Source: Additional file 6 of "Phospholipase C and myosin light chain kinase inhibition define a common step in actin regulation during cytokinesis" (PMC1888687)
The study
The authors add drugs to living crane-fly and Drosophila spermatocytes during cell division and film them, to test what phospholipase C (PLC, the enzyme that cleaves the membrane lipid PIP2) and myosin light chain kinase do in cytokinesis.

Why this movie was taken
It tests ET-18-OCH3 (edelfosine), a PLC inhibitor structurally unrelated to the more commonly used U73122. One dividing spermatocyte from a third-instar Drosophila melanogaster larva is held in a fibrin clot and perfused with Insect Ringer's buffer at about 25°C. 35 µM ET-18-OCH3 is stated to be added at 5 min 35 s. Single panel, phase contrast, 100× oil objective; no fluorescent marker. In this preparation mitochondria and parafusorial membranes appear dark and outline the spindle. The printed clock (h:min:s.ms) runs from 0 to about 8 min; distinct frames are about 5 s apart (estimated from the frame count). No scale bar in the frames shown.

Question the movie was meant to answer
How do the cell's outline, its equatorial region and the dark internal membranes behave over time, before and after the drug is added?

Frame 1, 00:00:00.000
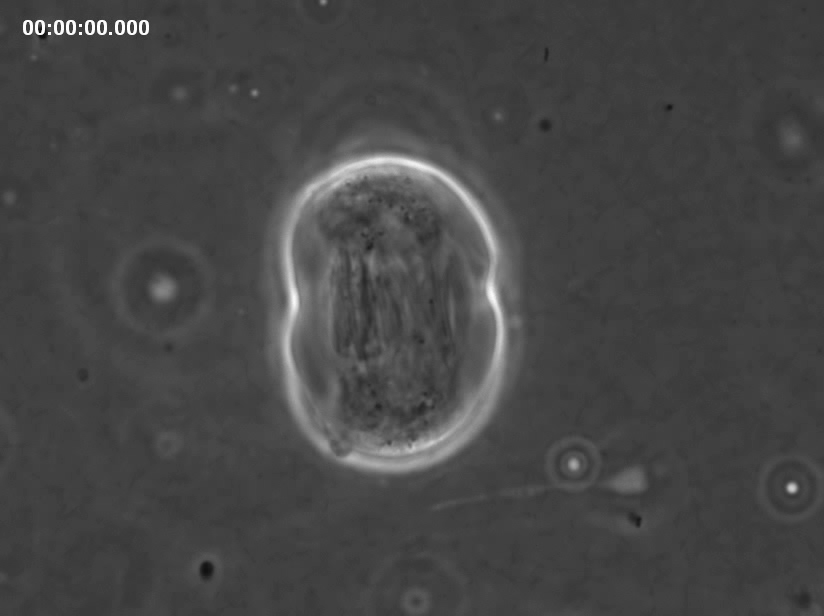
A Drosophila spermatocyte in meiosis divides by drawing a ring of actin and myosin II tight beneath the plasma membrane at its equator. From work in other cells, spindle microtubules activate Rho there, which drives actin assembly and raises phosphorylation of the myosin light chain. The ring must then stay anchored to the membrane as it shortens. PIP2 probably helps, since it binds anchoring and actin-regulating proteins. PLC turns PIP2 over, yielding IP3, which can release calcium from internal stores and so, through calmodulin, activate myosin light chain kinase. Adding ET-18-OCH3 will ask whether a furrow already under way still needs that turnover; until then the cell serves as its own control.

The cell has just begun cytokinesis, probably in late anaphase or early telophase. It is elongated along the spindle axis, and its cortex dips in on both sides of the equator, so the ring is already pulling, though the furrow is still shallow and the cell wide. Mitochondria and parafusorial membranes run as dark parallel strands through the midzone, still uncompressed by the furrow, while granular dark material gathers toward both poles. Chromosomes and the ring itself cannot be made out, so the stage and ring activity are inferred from shape.

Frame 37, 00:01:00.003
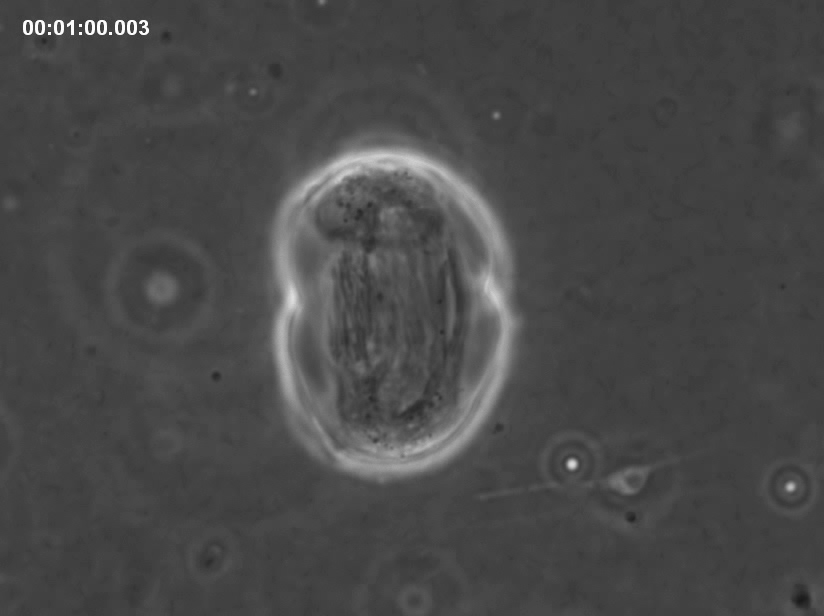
The contractile ring has closed the equator very little during this first minute of untreated baseline. The indentation looks sharper on both sides, but the distance across it has barely shortened. A focus shift at the end thickens the cell edge, exaggerating the contrast between furrow and bulging halves. Early ingression is probably slow because the ring is still assembling and aligning its actin and myosin while pulling against a stiff cortex and a broad spindle, though a phase image cannot separate these causes.

The dark mitochondrial and parafusorial strands still run straight from one half to the other, with clear cytoplasm between them and the furrow, so the ring has not yet begun to bundle them. Near each pole, a paler patch bordered by dark membrane is now easier to see. These may be the sites where daughter nuclei are re-forming, but the new focal plane could have revealed them rather than the cell having just made them.

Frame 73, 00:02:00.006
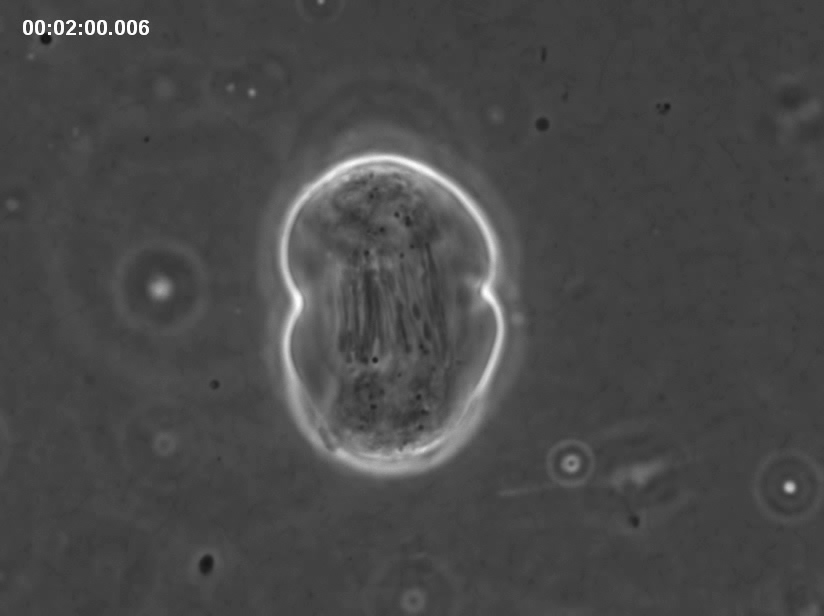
The contractile ring is pulling slowly but steadily, drawing the equator in by roughly 3–4% while pole-to-pole length stays about the same. The gain is small and part of it comes from the drifting focal plane, but the notch is narrower and better defined on both sides, as expected if actin and myosin are now concentrated in a tight band. The two sides of the furrow do not lie exactly opposite each other, so the ring may be slightly tilted relative to the spindle.

The mitochondria and parafusorial membranes still lie in nearly parallel strands across the midzone, with clear cytoplasm between them and the furrow. The ring is therefore working mainly against the cortex and cytoplasm, not yet compressing the central spindle. Strands stand out more distinctly, probably because a different plane is in focus. The pale patches near the poles have become indistinct for the same reason, so my suggestion of re-forming nuclei remains unsupported. Without drug, this furrow is advancing, if slowly.

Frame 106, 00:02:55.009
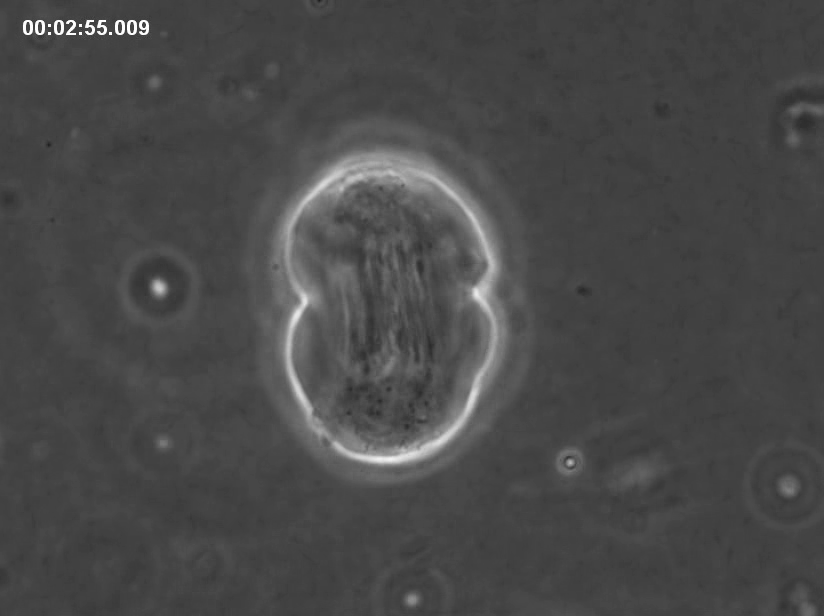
The contractile ring keeps pulling, perhaps slightly faster than before. The equator has narrowed by about 9%, but the two halves also look about 4% narrower because the focal plane has moved, so real ingression is nearer 5%. The notch is deeper and more acute on both sides. On one side the cortex just above the furrow now makes an angular shoulder overhanging the notch, so membrane and cortex fold sharply into the furrow there. This probably reflects tension confined to a narrow band, with softer cortex alongside bulging as cytoplasm is displaced, though local membrane slack could give the same shape.

Mitochondria and parafusorial membranes still run in nearly parallel strands through the midzone, with clear cytoplasm separating them from the furrow. They do not bend inward at the equator, so the ring has yet to compress them. Still without drug, the furrow advances without pausing or regressing, the baseline against which the inhibitor must be judged.

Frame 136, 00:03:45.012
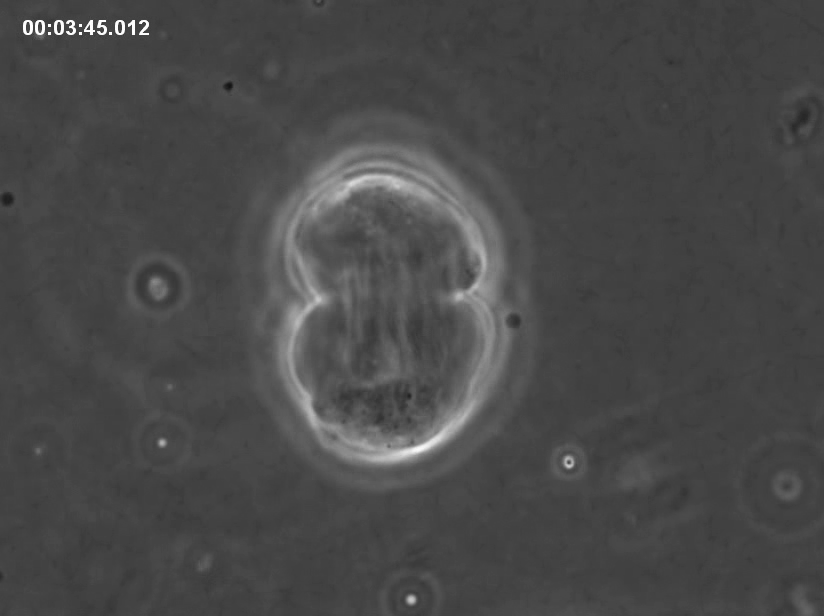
The contractile ring keeps its furrow drawn in and is probably still closing, but how fast cannot be read here. The bright inner edge of the furrow moves in by about 18% in 50 seconds, steadily from both sides, yet the outer edge of the cell's halo at the equator hardly moves, and the cell edge splits into a double line as the focal plane leaves the equator. Most of the apparent narrowing is therefore optical, and an acceleration is not shown. If closure has quickened somewhat, better-aligned actin and myosin or a softer cortex could each explain it.

The two halves look like rounded, daughter-like lobes joined by a sharp cleft, consistent with tension confined to the ring while displaced cytoplasm fills the softer cortex beside it. The angular shoulder beside the furrow now looks like a rounded bulge, which fits that better than a lasting fold of slack membrane, although the new plane also softens it.

The furrow tips seem to approach the outermost mitochondrial and membrane strands in this plane, but the strands remain roughly parallel and unpinched; their fading is probably defocus. The furrow is intact, two-sided and without any sign of regression before the drug.

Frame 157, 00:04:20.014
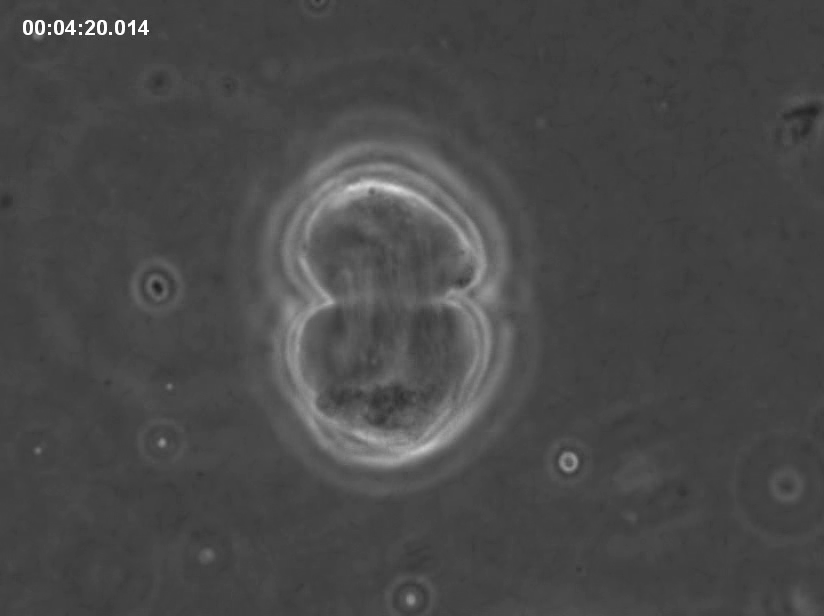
The contractile ring still holds a deep-looking, two-sided cleft, with no sign of relaxation, but its progress over these 35 seconds is small or unreadable. The bright inner edge of the furrow moves in by about 11%, while the outer edge of the cell's halo at the equator moves by only about 3%, and the doubled outline shows the focal plane lying well away from the equator. Closure may therefore be continuing slowly; a fast phase is not established. The ring must still be well anchored to the membrane, because the cortex folds inward with it on both sides.

A faint pale band now spans the equator between the furrow tips. It is probably the furrow's upper or lower surface coming into view, as expected for a cleft that runs all around the cell, though defocus could contribute; it does not show a finished septum. The mitochondrial and membrane strands fade where they cross it, yet remain roughly parallel on either side. In this plane the furrow tips appear to reach the outermost strands, but because the plane makes the equator look too narrow, contact with the midzone cannot be concluded. Before any drug, this cell has an intact, well-held furrow.

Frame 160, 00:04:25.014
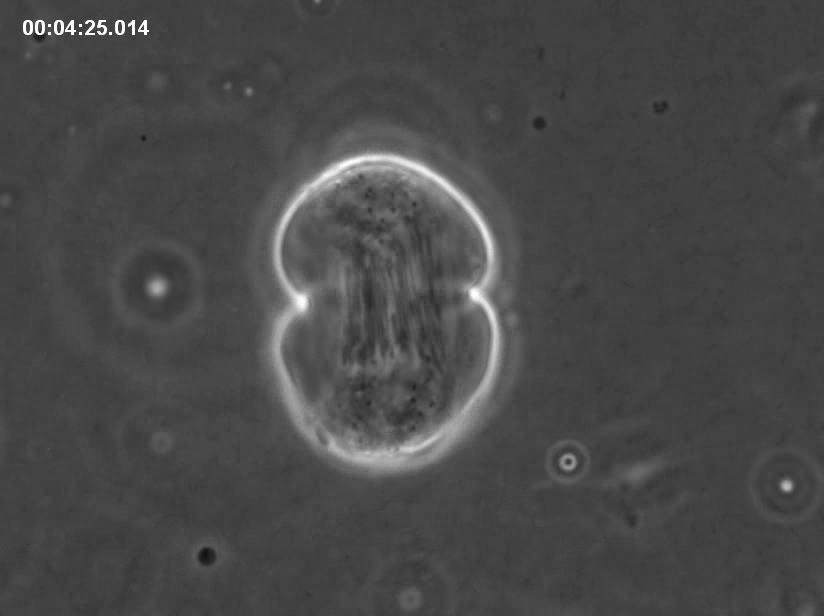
The furrow almost certainly has not relaxed in these 5 seconds, although the equator now looks far wider. Refocusing sharpened the whole cell at once and widened the lobes too, so the jump is optical. Judged in this plane, the ring has narrowed the equator by roughly 12% since the start. Compared with a matching plane at about 2:10, the equator is some 7% narrower, so the ring has closed at about 3% per minute, perhaps up to twice as fast as in the first two minutes but without a late burst. The lobes are no narrower than they were then, so cytoplasm displaced from the equator has probably been accommodated in the two halves.

The ring is still holding a sharp, two-sided cleft between rounded lobes, so its tension remains focused and coupled to the membrane. Mitochondria and parafusorial membranes run as straight strands through the midzone, separated from both furrow tips by clear cytoplasm, so the ring has not reached them. The strong pale equatorial band has faded, which fits an out-of-plane furrow surface and argues against a septum. The cell remains undrugged, with a moderate furrow and an uncompressed midzone.

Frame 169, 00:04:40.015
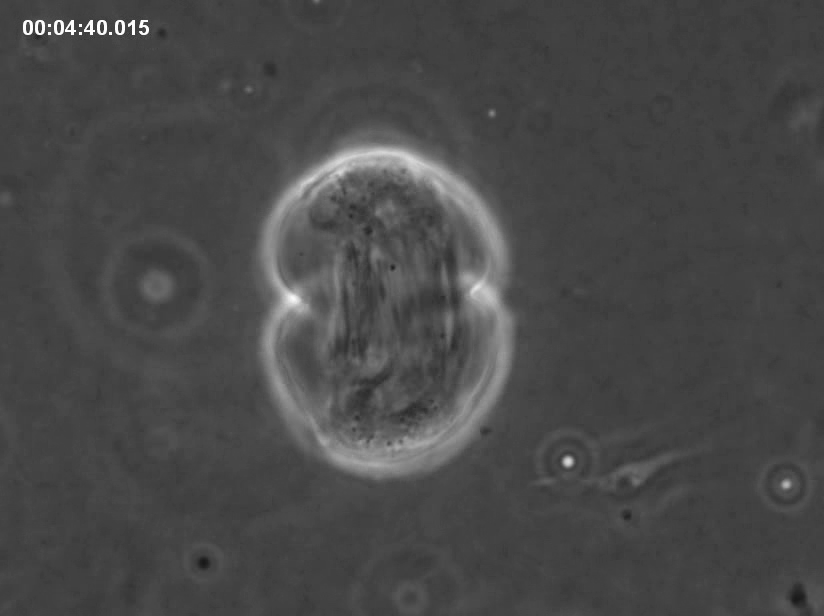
The contractile ring holds its cleft but does not measurably close over these 15 seconds. In the first 10 seconds, with focus changing little, the distance between the furrow tips changes by no more than measurement error. The equator then looks about 3% wider, but the lobes widen by about 5–6% in the same refocusing step, so this is not relaxation. Ingression this slow would be hard to detect over so short a time, and a brief pause cannot be excluded.

The new plane probably cuts deeper through the spindle: mitochondrial and parafusorial strands flank a paler interior, as expected if these membranes sheathe the spindle. The strands stay straight, with a wide clear gap to the furrow on one side but only a narrow one on the other, so the spindle may lie off-centre within the ring. Pale areas edged by curved dark membrane reappear near both poles, keeping re-forming nuclei possible but unproven. The drug is still about a minute away.

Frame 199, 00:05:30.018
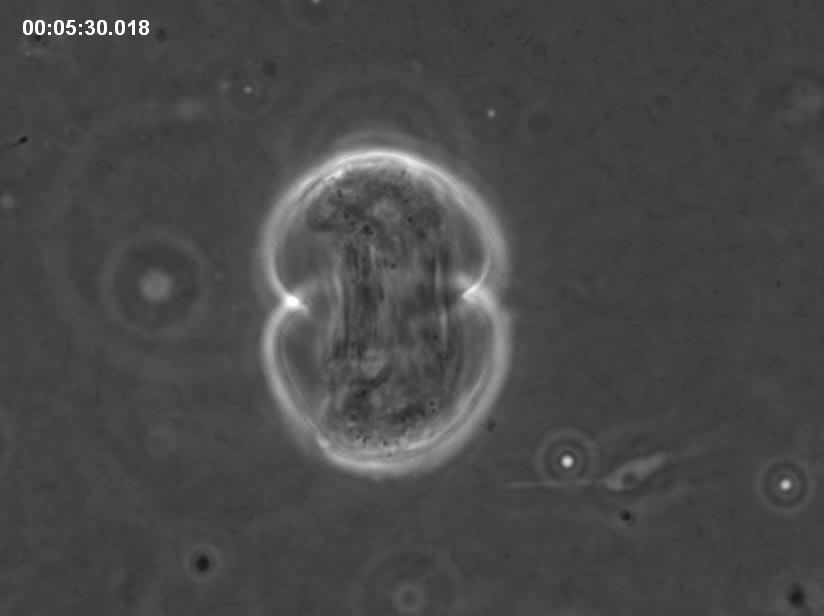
The contractile ring is closing only very slowly as the untreated baseline ends. Over 50 seconds the equator narrows by about 1–3% when similar focal planes are compared, and the lobes keep nearly the same width. That is close to the limit of what can be measured, so slow closure at the earlier rate of about 3% per minute and a brief pause both fit. The cleft looks tighter in between and then slightly wider again, but the focus shifts and returns over the same period, so this is not a contraction and relaxation. Actomyosin is probably still sliding or shortening against cortical resistance, with the membrane firmly attached, since both sides keep a sharp fold.

The mitochondrial and parafusorial strands stay straight, so the ring is not yet visibly squeezing the midzone, though one furrow tip lies close to the outermost strands. Pale areas bordered by dark membrane come into view near both poles in more than one plane, modestly supporting re-forming nuclei. ET-18-OCH3 is due in 5 seconds; it will meet a moderate furrow that is at best slowly advancing.

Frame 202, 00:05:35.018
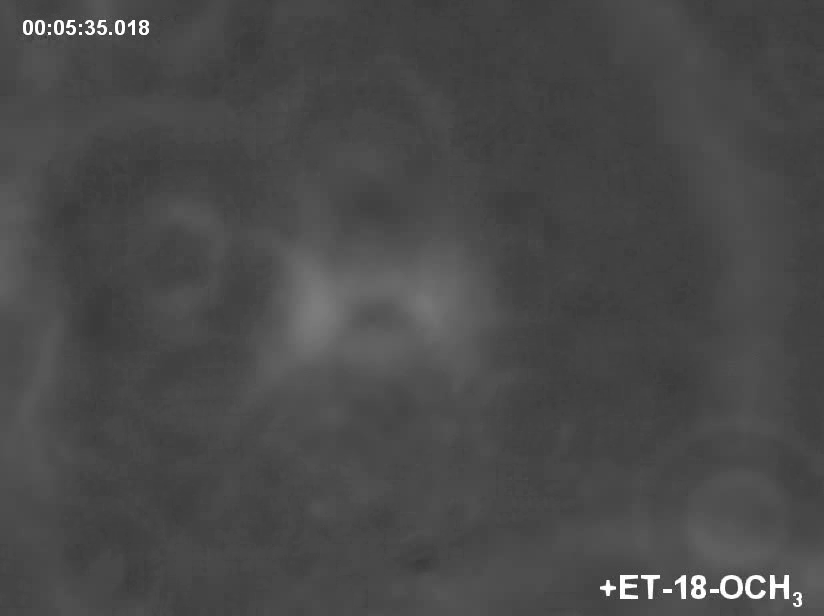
The drug has just reached the spermatocyte, and nothing in this frame shows a response to it. The whole field loses focus at once, probably because perfusion shifted the chamber, so the vanished cell edge and mitochondrial strands do not mean that the cell lysed or its membranes dispersed. Two blurred pale patches flank the equator, probably out-of-focus light from the two sides of the cleft. They suggest that the cell is still in place and indented, but the furrow's width cannot be judged.

ET-18-OCH3 is a lysolipid-like ether lipid that must first insert into the plasma membrane, so its effect on PLC probably lags its arrival. If it blocks PIP2 cleavage, less IP3 and calcium should be made, which could weaken myosin light chain kinase activity and ring tension. It can also disturb membranes and other lipid enzymes, so any later change need not come from PLC alone. The last sharp view, 5 seconds ago, remains the pre-drug reference.

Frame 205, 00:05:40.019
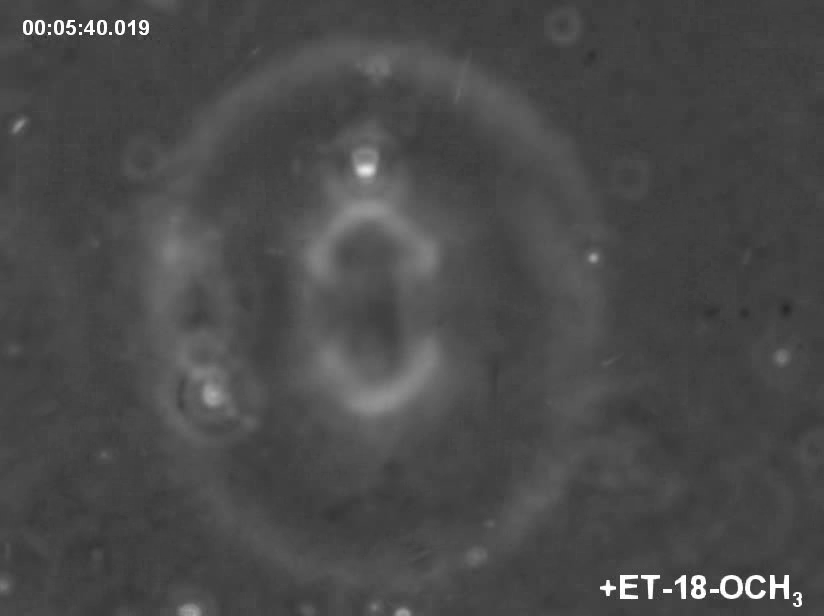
The spermatocyte shows no response to the drug that can be read yet, 5 seconds after addition. The focal plane now lies well above or below the cell, where small particles look sharp, so neither the contractile ring nor the mitochondrial and parafusorial strands can be followed. Two pale arcs face each other along what is probably the spindle axis, with gaps between them and a broad pale halo around them. They are probably defocused light from the cell's two lobes and edge, not new membrane, re-formed nuclei or a swollen cell.

The overall pattern still suggests a cell in place and elongated, with no clear sign of lysis, but blur this strong could hide subtler damage. The pale patches of 5 seconds ago have given way to a different pattern, so they were weaker evidence for a persisting indentation than I suggested. Whether blocking PLC slows the ring must wait until the equator is back in focus.

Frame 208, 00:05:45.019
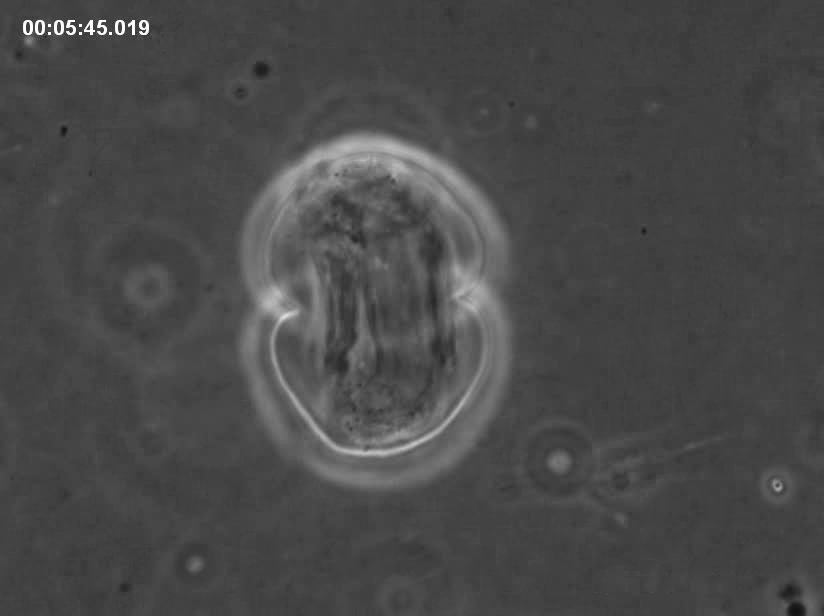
The contractile ring is still holding its furrow 10 seconds after ET-18-OCH3 arrived, so the drug has caused no immediate collapse of tension or detachment of the membrane. Back in focus, the cortex still folds sharply inward on both sides, leaving the equator roughly three-quarters as wide as the lobes. The different focal plane prevents a reliable test of whether closure has slowed. The drug may not yet have affected PLC, and myosin already phosphorylated could sustain tension for a while even if PIP2 cleavage has stopped.

Mitochondrial and parafusorial strands still run nearly straight through the midzone, close to one furrow tip and clear of the other, so the spindle's membrane sheath has survived perfusion. One lobe has a straight flank tapering to its pole. The same flank already looked straight well before the drug, around 2:40 to 3:30, so it is not a drug response; uneven cortical tension or contact with the fibrin may flatten it. The intact outline also confirms that the previous blur was not lysis.

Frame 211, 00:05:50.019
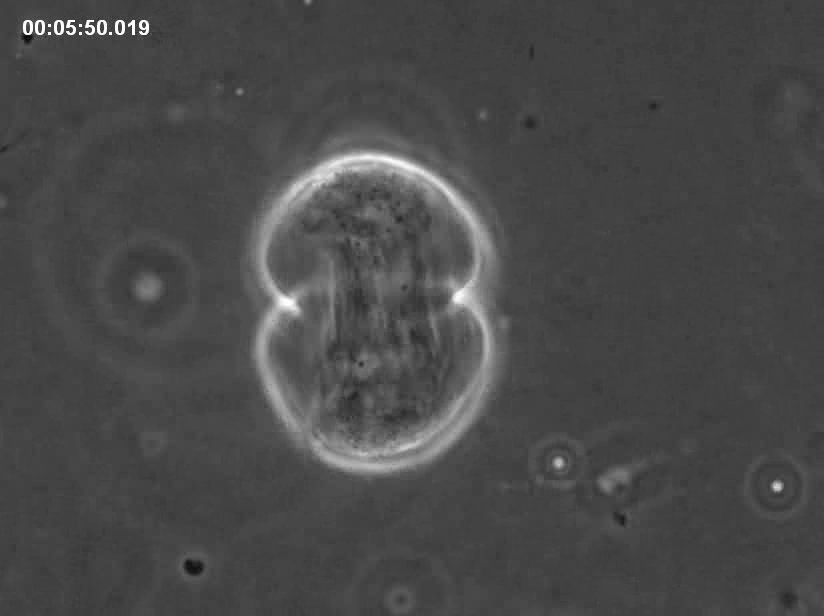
The contractile ring still holds its furrow 15 seconds after ET-18-OCH3 arrived, with no measurable closure or relaxation in these 5 seconds. The distance between the furrow tips is unchanged within error, and both sides keep a sharp fold, so the ring remains under tension and attached to the membrane. The cell edge thickens as the focal plane moves, so the lobes' slightly wider look is not swelling. At the slow pre-drug rate, 5 seconds of normal closure would also be undetectable, so this neither shows nor excludes PLC inhibition.

The straight flank of one lobe is softer in this plane but has not gone, so it remains of uncertain cause. Mitochondrial and parafusorial strands look finer and paler, probably because a different layer of the spindle sheath is in view. They still run straight between the lobes, with clear cytoplasm on both sides, so the furrow is not compressing the midzone here.

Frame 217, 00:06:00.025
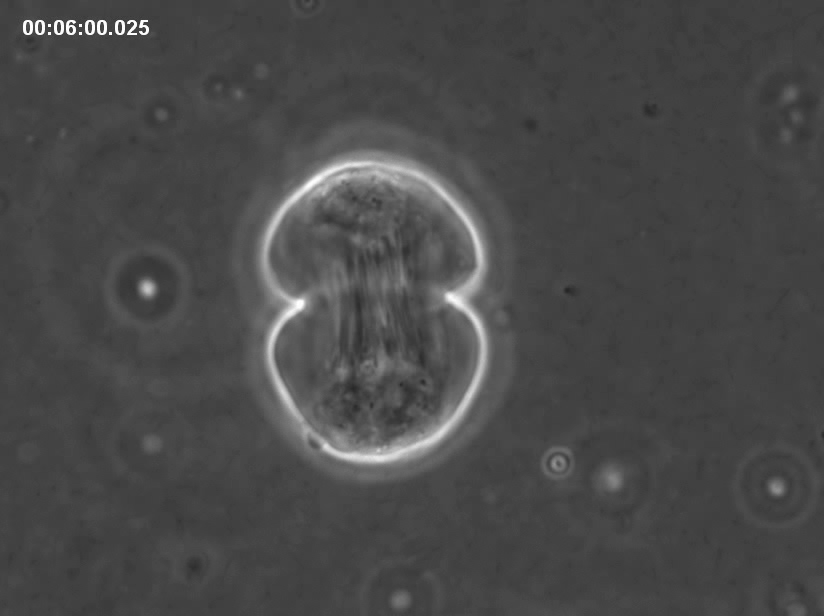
The contractile ring is still closing 25 seconds after ET-18-OCH3 arrived. The equator has narrowed by about 8% in 10 seconds, but sharper focus also makes the lobes look up to about 5% narrower, so real ingression is smaller. Halfway through, at 5:55, the equator is some 4–7% narrower than in a similar plane at 4:25, which supports continued closure since before the drug. Both furrow tips move inward, with no sign of relaxation. The drug has therefore not stopped the ring yet, either because PLC inhibition is still developing or because myosin that is already active keeps pulling.

The lobe flank beside one furrow tip bends sharply and overhangs the cleft, as expected if a narrow band pulls against softer neighbouring cortex. A similar shoulder was visible in this kind of plane before the drug, at about 2:55. The small dark body at the edge where the straight flank meets the pole was also present then; it may be a bleb or adhering material, and adhesion could explain the flattening.

Mitochondrial and parafusorial strands look crisp and straight, with clear cytoplasm on both sides, so the spindle's membrane sheath remains intact and not visibly pinched.

